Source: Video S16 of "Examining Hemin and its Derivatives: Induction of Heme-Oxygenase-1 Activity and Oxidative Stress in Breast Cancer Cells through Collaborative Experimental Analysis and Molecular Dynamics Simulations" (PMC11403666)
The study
The authors treat MDA-MB-231 human triple-negative breast cancer cells with hemin or with hemin joined to tyrosine (H-Tyros) or styrene (H-Styr), and test migration, heme oxygenase-1, apoptosis markers, mitochondrial function and reactive oxygen species (ROS).

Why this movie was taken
It is one of a set comparing intracellular ROS between compounds and doses, with untreated labelled and unlabelled controls. Cells in a 96-well plate were loaded with 25 µM DCF-DA for 45 min, washed, then given H-Styr in medium without serum or phenol red. By file order the dose is 2 µM; the text's video numbering is inconsistent, so 4 µM is possible. Green is DCF fluorescence, which reports ROS; the grey layer is probably transmitted light (not stated). Single panel, IncuCyte S3 live imaging, one image per hour, printed clock 0 to 24 h. Field 0.75 x 0.75 mm; scale bar 400 µm.

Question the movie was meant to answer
Does the green ROS signal in the cells change over 24 h with H-Styr, and if so when and where?

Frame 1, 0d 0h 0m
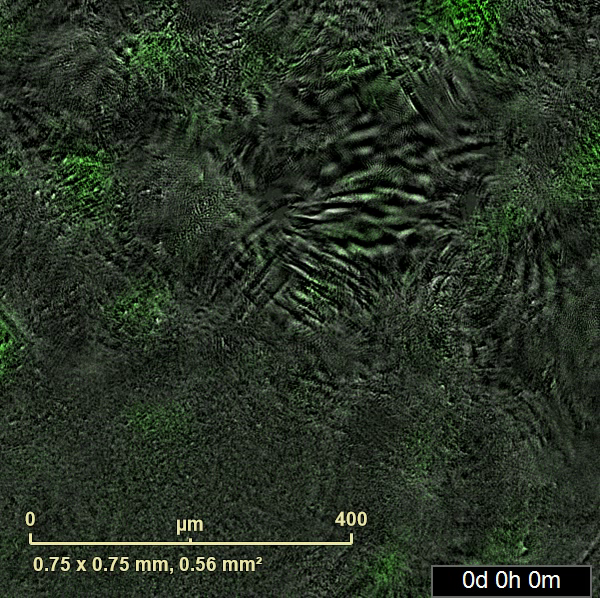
The system is a culture of MDA-MB-231 breast cancer cells balancing oxidant production against antioxidant defence. Mitochondria and NADPH oxidases are the usual oxidant sources, while glutathione, catalase and peroxidases keep levels low. Esterases inside the cells trim DCF-DA to a trapped, non-fluorescent form, which oxidants convert to fluorescent DCF. The signal therefore reports accumulated dye oxidation, not one particular ROS, and can fall if DCF leaks out or bleaches.

H-Styr carries hemin's redox-active iron. From work on heme, it could drive peroxide chemistry and oxidize the probe directly, but it could also induce heme oxygenase-1, which degrades heme to biliverdin, carbon monoxide and iron. The experiment asks which way the balance tips over 24 h.

At the start, some dye is already oxidized: DCF is weak overall, with brighter patches scattered mostly through the upper half and left side of the field. This is probably basal oxidation plus loading and handling, since H-Styr has had little time to act. The patches are roughly 60–90 µm across, wider than a typical single cell, so they may be cell groups or defocused light. Cell outlines are not resolved, so attachment, shape, viability and the subcellular source of ROS cannot be judged yet.

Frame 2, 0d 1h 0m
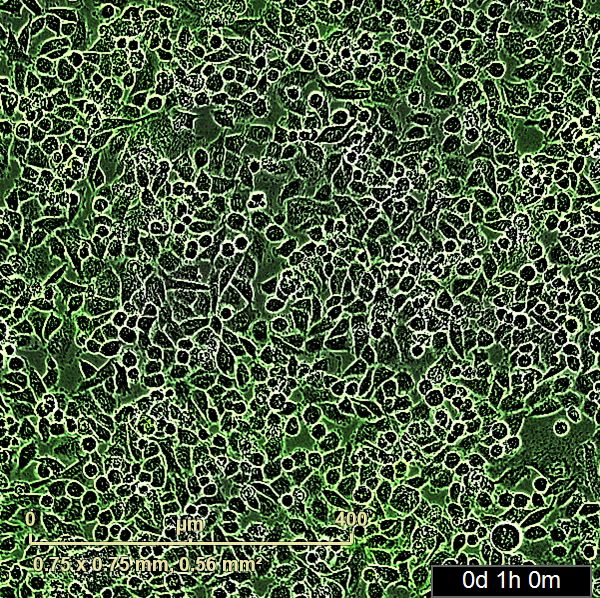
The MDA-MB-231 cells form a crowded, nearly continuous layer. Spindle-shaped and polygonal cells are spread and adherent, while many others are rounded. Rounding could mean division, weak attachment, crowding or stress, and with no readable shapes at 0 h it cannot be credited to H-Styr.

DCF now looks brighter across the field, but the optics refocused over this hour, so a real rise in oxidation is unproven. The signal also fills cell-free gaps and rims cells rather than filling their bodies, which look dark in the transmitted layer. Some may be DCF that leaked out, dye oxidized by heme in the medium, or background.

A few small cells or clumps stand out with compact, stronger signal, several near the earlier bright patches. Those patches were therefore probably defocused light from these few strongly oxidized or heavily loaded cells, not broad groups. This frame is the better baseline for later changes.

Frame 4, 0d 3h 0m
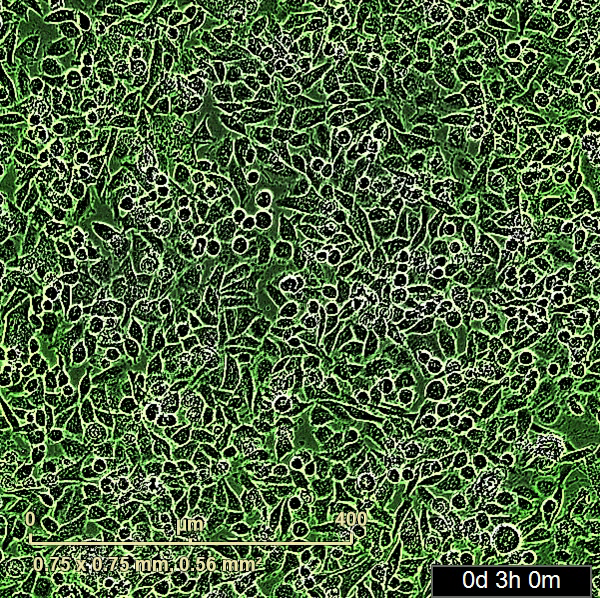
The MDA-MB-231 cells are spreading and migrating, so in these first hours the layer looks active rather than collapsing. More cells are now elongated or polygonal and fewer are round, though rounded clusters remain. Cells have also moved into much of the large gap at the lower right, mostly between 2 and 3 h. This favours recovery from washing and handling over early H-Styr toxicity as the reason for much of the earlier rounding, although some round cells may be dividing. A few coarse, granular clumps could be piled-up or dying cells.

DCF brightens across the field, by about a quarter on average between 1 and 3 h as displayed, with the lower left gaining most by 2 h and the lower right by 3 h. Focus is now stable, so this is a genuine gain in displayed signal. H-Styr's heme, cellular oxidants or continued processing of loaded dye could drive it. Because the remaining cell-free gap brightens in step, leaked DCF, dye oxidized outside cells or blurred light could contribute, so a rise in intracellular ROS is not established. The few compact, strong signals no longer stand out, probably through dye loss, bleaching or movement of those cells.

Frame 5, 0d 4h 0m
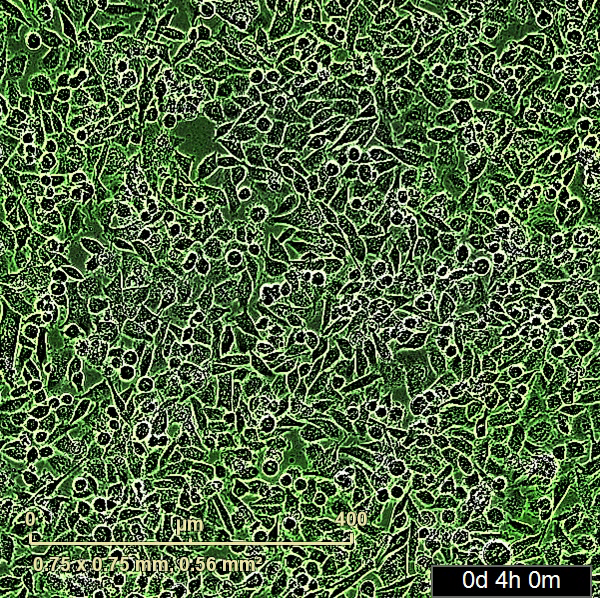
The MDA-MB-231 cells keep spreading and rearranging, with no clear new rise in DCF oxidation. In the rounded group near the centre, some cells have probably flattened, since elongated cells now lie where several round ones sat, while others stay round. Such mixed behaviour fits uneven reattachment or asynchronous division better than a uniform toxic response to H-Styr, though single hourly frames cannot follow every cell.

Cells have largely covered what remained of the lower-right gap, while neighbours have drawn apart to widen another in the upper left. Probably actin-driven protrusion and changing adhesion redistribute cells within the layer. The whole field also shifts slightly, so only relative movement counts as migration.

DCF keeps its earlier pattern, stronger toward the lower edges and sides and weaker centrally. The newly widened gap still carries a moderate, even signal despite lacking cells, strengthening the case that part of the signal is background or extracellular dye rather than intracellular ROS.

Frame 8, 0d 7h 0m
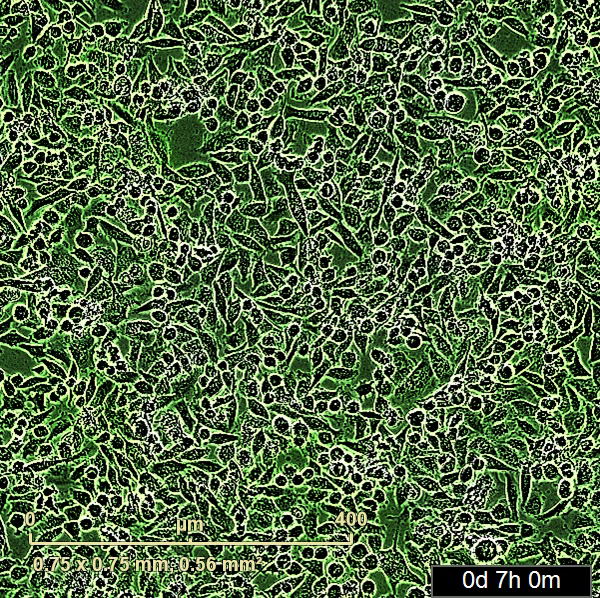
The MDA-MB-231 cells keep moving, but the layer is becoming patchier, while DCF oxidation holds a plateau. Cells gather into clusters and strands while gaps open or widen at the left edge, across the upper part and at the lower right; the earlier upper-left gap stays open. Shifting traction and adhesion probably redistribute cells without closing the layer, perhaps because serum-free medium limits growth and spreading.

Rounded cells remain abundant and look more numerous in places, so the earlier recovery of spreading has not continued steadily. Some may be dividing, but one unusually large round cell at the lower right, about 36 µm across, has stayed round in every hourly frame since 1 h, far longer than ordinary mitosis usually lasts. It could be arrested, polyploid or poorly attached. Many neighbours stay elongated, so general toxicity from H-Styr is not evident.

DCF in the lower right peaks at 5 h and then fades, leaving a more even field by 7 h. The field average neither rises nor falls clearly from 4 to 7 h and stays about a quarter above its 1 h level. Probe oxidation and dye loss could be roughly balanced.

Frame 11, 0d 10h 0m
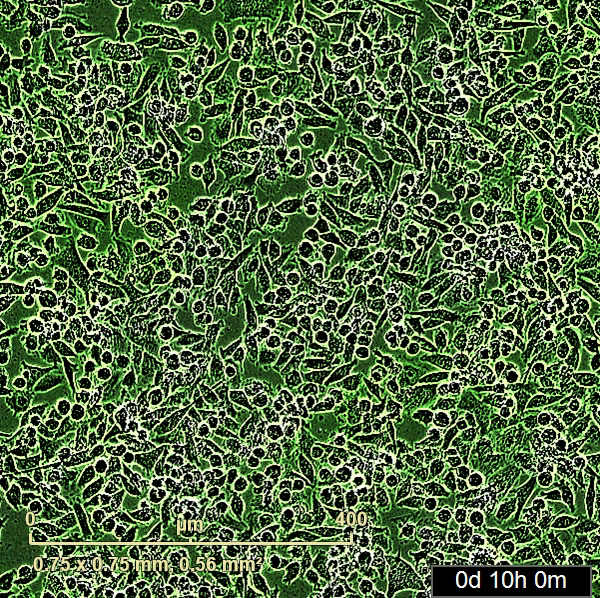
The MDA-MB-231 layer keeps shifting from even coverage toward clusters separated by bare lanes. Cells around the upper-left gap pull apart by 8 h, and round cells then occupy it by 9 h, while further gaps open across the upper and central field by 10 h. Rounded cells gather into tighter groups, especially in the upper centre and right of centre. Cell–cell adhesion and contraction probably outcompete spreading in serum-free medium; weakened attachment or early stress from H-Styr could add to this, but many elongated cells persist and widespread lysis or detachment is not evident.

DCF brightens locally at the left by 8 h and higher in the upper left by 9 h, and these patches move rather than build in place. Beneath them, the field average edges up by nearly a tenth between 7 and 10 h, just above any earlier hour, so the plateau may be ending. At 10 h, flattened cells at the lower right look brighter than nearby gaps, suggesting that some signal is cell-associated. Edge contrast still prevents assigning it to mitochondria or another compartment.

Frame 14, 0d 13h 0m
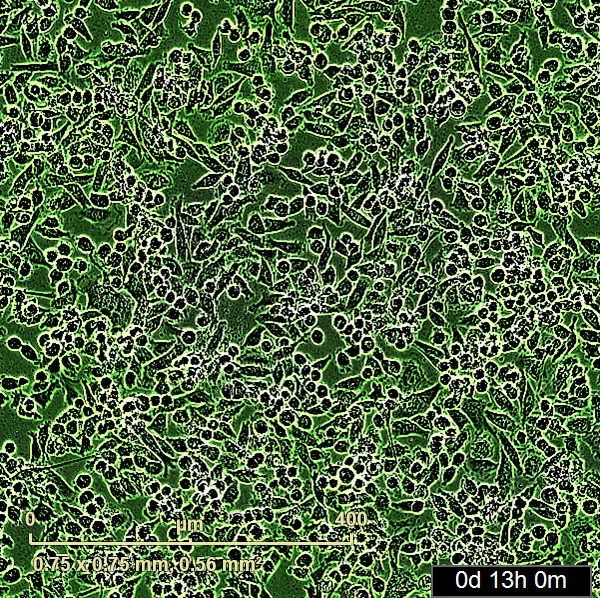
The MDA-MB-231 cells continue to separate into compact clusters and open lanes, yet many still have working adhesion and protrusion. By 13 h round cells form chains and knots beside wider gaps at the left and centre. In the left-hand gap, a cell that is round at 11 h gains a flat fringe by 12 h, and what is probably the same cell lies thinly spread by 13 h, as expected from actin-driven lamellar spreading. Rounding is therefore probably reversible for at least some cells. Nearby, a broad, granular cell about 60 µm across stays flattened from 11 to 13 h; it may be polyploid, or simply very spread. Serum deprivation, crowding and H-Styr stress all remain possible causes of the clustering.

DCF fluctuates upward, peaking at 12 h and easing at 13 h, when the field average is still about a third above its 1 h level. The left side brightens by 11 h while the centre stays dimmer through 13 h. Cells and gaps share both the regional contrast and the gain, so the slow rise is real as displayed but cannot be assigned to intracellular ROS alone.

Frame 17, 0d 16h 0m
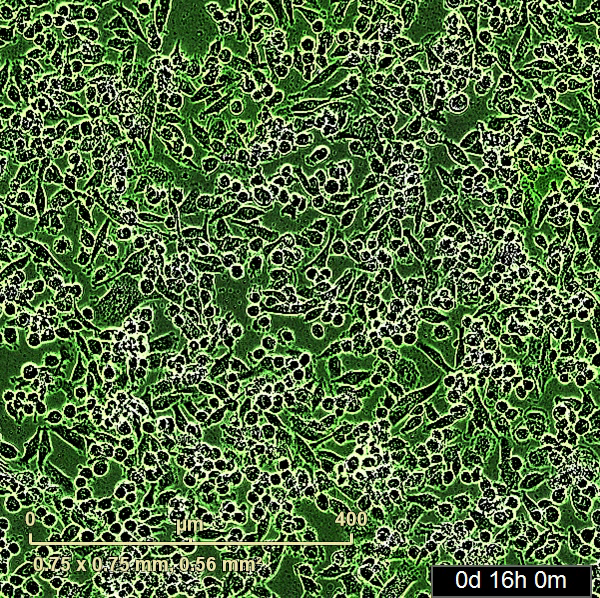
The MDA-MB-231 cells keep pulling into clusters, and the lower-left layer now opens most clearly. A small gap there at 14 h widens by 15 h and persists at 16 h, crossed by spindle cells whose tips meet at a shared point. That suggests they still carry tension through adhesions as neighbours draw away. A long, thin process beside this area is shorter by 14 h and gone by 15 h, probably a retracting tail. The broad, granular cell nearby remains flattened, so it still adheres despite the surrounding rearrangement. Round cells stay abundant, but no wave of lysis or detachment is evident.

At 16 h a local DCF patch, several cells wide, appears toward the upper right over both cells and a small gap. Strongly oxidized or dying cells could cause it, as could blurred light from an overlying clump. More broadly, the field average reaches a new high at 16 h, nearly half above its 1 h level, and the centre that was dim at 13 h has brightened to nearly match its surroundings. Probe oxidation is therefore probably continuing to accumulate across the well, in or around the cells.

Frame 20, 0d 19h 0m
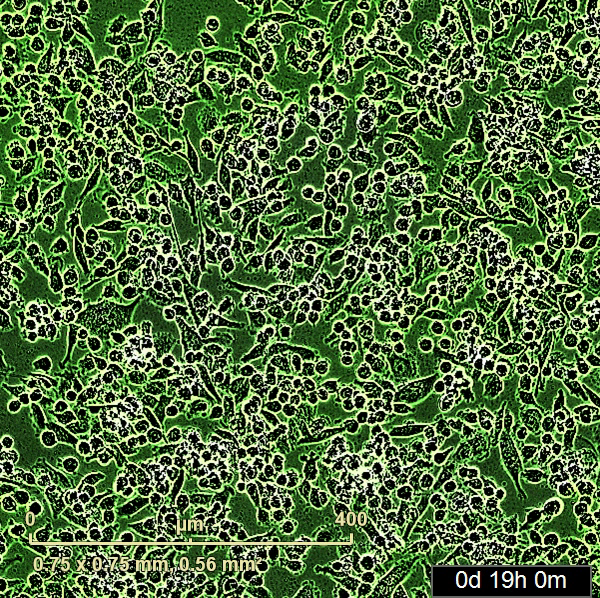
The MDA-MB-231 cells continue to draw into compact clusters, with spread and spindle cells stretched between them. Around the lower-left gap, the shared contact between spindle tips is lost by 18 h, and the opening then broadens toward the left edge, as expected if adhesions release and the cells recoil or migrate apart. Nearby, the broad, granular cell changes outline and has a pointed extension by 19 h, so it still adheres and remodels its edge, probably through actin, rather than lying inert. The upper gap has also widened, while a coarse, granular clump toward the upper right is more tightly packed; piled-up living cells and dying cells cannot be separated there.

The local DCF patch near that clump extends down the right side at 17 h but fades by 18 h; by 19 h the upper left is brighter instead. These patches are transient, but they ride on a field-wide gain that continues to 19 h, when the average is about 55% above its 1 h level. Bare gaps have brightened by a similar proportion. That pattern fits steady oxidation of dye in cells, in the medium or both, with DCF leakage spreading it, better than bursts confined to a few cells.

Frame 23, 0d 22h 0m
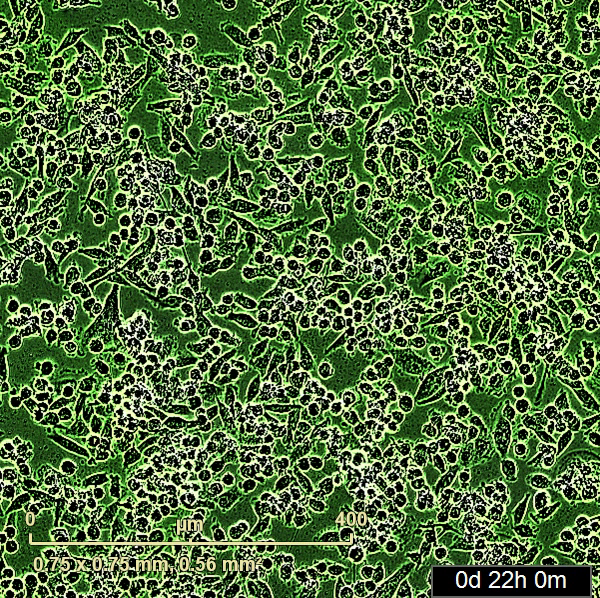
The MDA-MB-231 cells keep remodelling within a patchy layer, while DCF oxidation levels off high. The broad, granular cell in the lower-left gap narrows by 21 h and becomes fan-shaped by 22 h, tapering to a point that reaches neighbouring spindle cells. It is probably polarizing, with actomyosin pulling one side into a tail while the other stays spread. A long, curved process beside it at 21 h is gone by 22 h, probably retracted. The central gap remains open, bordered by clustered cells, so adhesion and contraction still prevail over spreading.

Below that gap, an enlarged round cell at 21 h is replaced by two smaller, touching round cells at 22 h. This could be a division, though arriving neighbours could produce the same pair at hourly sampling.

The upper-left DCF brightening fades by 21 h, but the field average stays between about 50 and 60% above its 1 h level, so the overall gain persists as local patches pass. New oxidation may be matched by dye loss, or the remaining probe may be running low. The right side near the upper-right clump brightens again by 21–22 h while the clump stays compact.

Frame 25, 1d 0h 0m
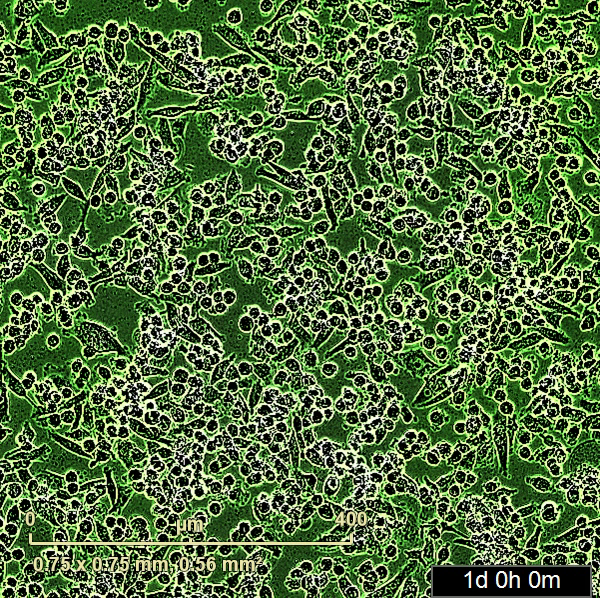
The MDA-MB-231 cells finish the 24 h still motile, in a clustered layer whose DCF signal has stayed high. The broad, granular cell loses its fan shape, spreading into a wide sheet by 23 h and narrowing to a pointed, half-moon form by 24 h. Such switching suggests repeated protrusion and retraction, so the polarity inferred at 22 h was brief. The crossing spindle cells above it have separated and the bare space there has widened, as has the upper-central gap, so contraction and migration still outpace gap closure. The upper-right clump loosens, with separate round cells now distinguishable, which favours piled-up cells over one solid dead mass, though viability remains untested.

At 24 h DCF is brightest along the top and right edges and weaker in the centre, with a field average about 55% above 1 h. Two movies of this set that are probably the untreated controls, judged from file order, stay nearly flat after 1 h. A treatment-linked gain in dye oxidation is therefore likely. Gaps brighten like cells, so whether the oxidation is intracellular ROS, heme chemistry in the medium or DCF that leaked out stays unresolved; DCF efflux was measured in cultured liver cells (PMC8147027).

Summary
MDA-MB-231 cells balance oxidant production against antioxidant defence. Trapped probe becomes fluorescent DCF when oxidized, so the signal reports net dye oxidation minus loss. H-Styr's heme could add oxidation or induce heme oxygenase-1; hemin raises ROS in human colon cells, where heme oxygenase-1 limits it (PMC7511955), but at higher doses than here. At 0 h a few weak DCF patches appear, but cells are unresolved. By 1 h a crowded layer of spread and round cells is visible. Until about 4 h many cells spread and largely cover the lower-right gap, probably recovering from handling. From about 7 h the layer becomes patchy. By 10 h bare lanes separate groups of round cells, and by 19–24 h compact clusters and wide gaps dominate, with spindle cells stretched between them. Contraction and cell–cell adhesion probably outcompete spreading. Cells keep protruding and retracting to 24 h, without an evident wave of lysis. DCF rises by 3 h, holds until about 9 h, climbs slowly to about 19 h and then stays high.

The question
Largely answered for when, not for where inside cells. Setting aside the 0–1 h refocus, displayed DCF rises about 25% from 1 to 3 h, stays level to about 9 h, then climbs to about 55% above the 1 h level by 19 h and remains there to 24 h. The gain is field-wide. Local patches (lower right at 3–5 h, left at 8–11 h, upper right at 16–17 h, upper left at 19 h, right side at 21–24 h) come and go on top of it. Two movies that are probably the untreated controls, judged from file order, stay nearly flat after 1 h, while the 8 µM H-Styr movie rises about 70%. So the rise is probably linked to H-Styr. Intracellular ROS is not proven, because cell-free gaps brighten in proportion to cells and edge contrast obscures cell bodies. These are single wells and display brightness, not calibrated intensity.

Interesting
First, the layer changes from nearly continuous at 4 h to clusters and gaps by 19–24 h; wide bare gaps grow from under 1% to about 4–5% of the field. In the two probable untreated controls, gaps shrink instead, which argues against culture conditions alone, although those wells began sparser. Contractility, weakened matrix adhesion, crowding or H-Styr stress could explain it. I am confident of the change, not the cause. Compare gap area and roundness at matched density with untreated and ROCK- or myosin-inhibited cells, alongside viability dyes.

Second, what is probably one broad, granular cell in the lower-left gap persists from 11 h, becomes fan-shaped at 22 h, spreads at 23 h and is pointed at 24 h. It may be a polyploid cell that stays motile. Confidence is moderate for its identity, low for ploidy. Track nuclear and actin labels every few minutes, then measure DNA content.

Third, the DCF rise appears over gaps as much as over cells. It could be DCF leaking from cells, dye oxidized by heme in the medium, or blurred light from cells. Confidence in the rise is good, in its compartment low. Test with raw fluorescence, dye-free and cell-free wells with H-Styr, medium replacement late in the run, and a genetically encoded peroxide sensor.

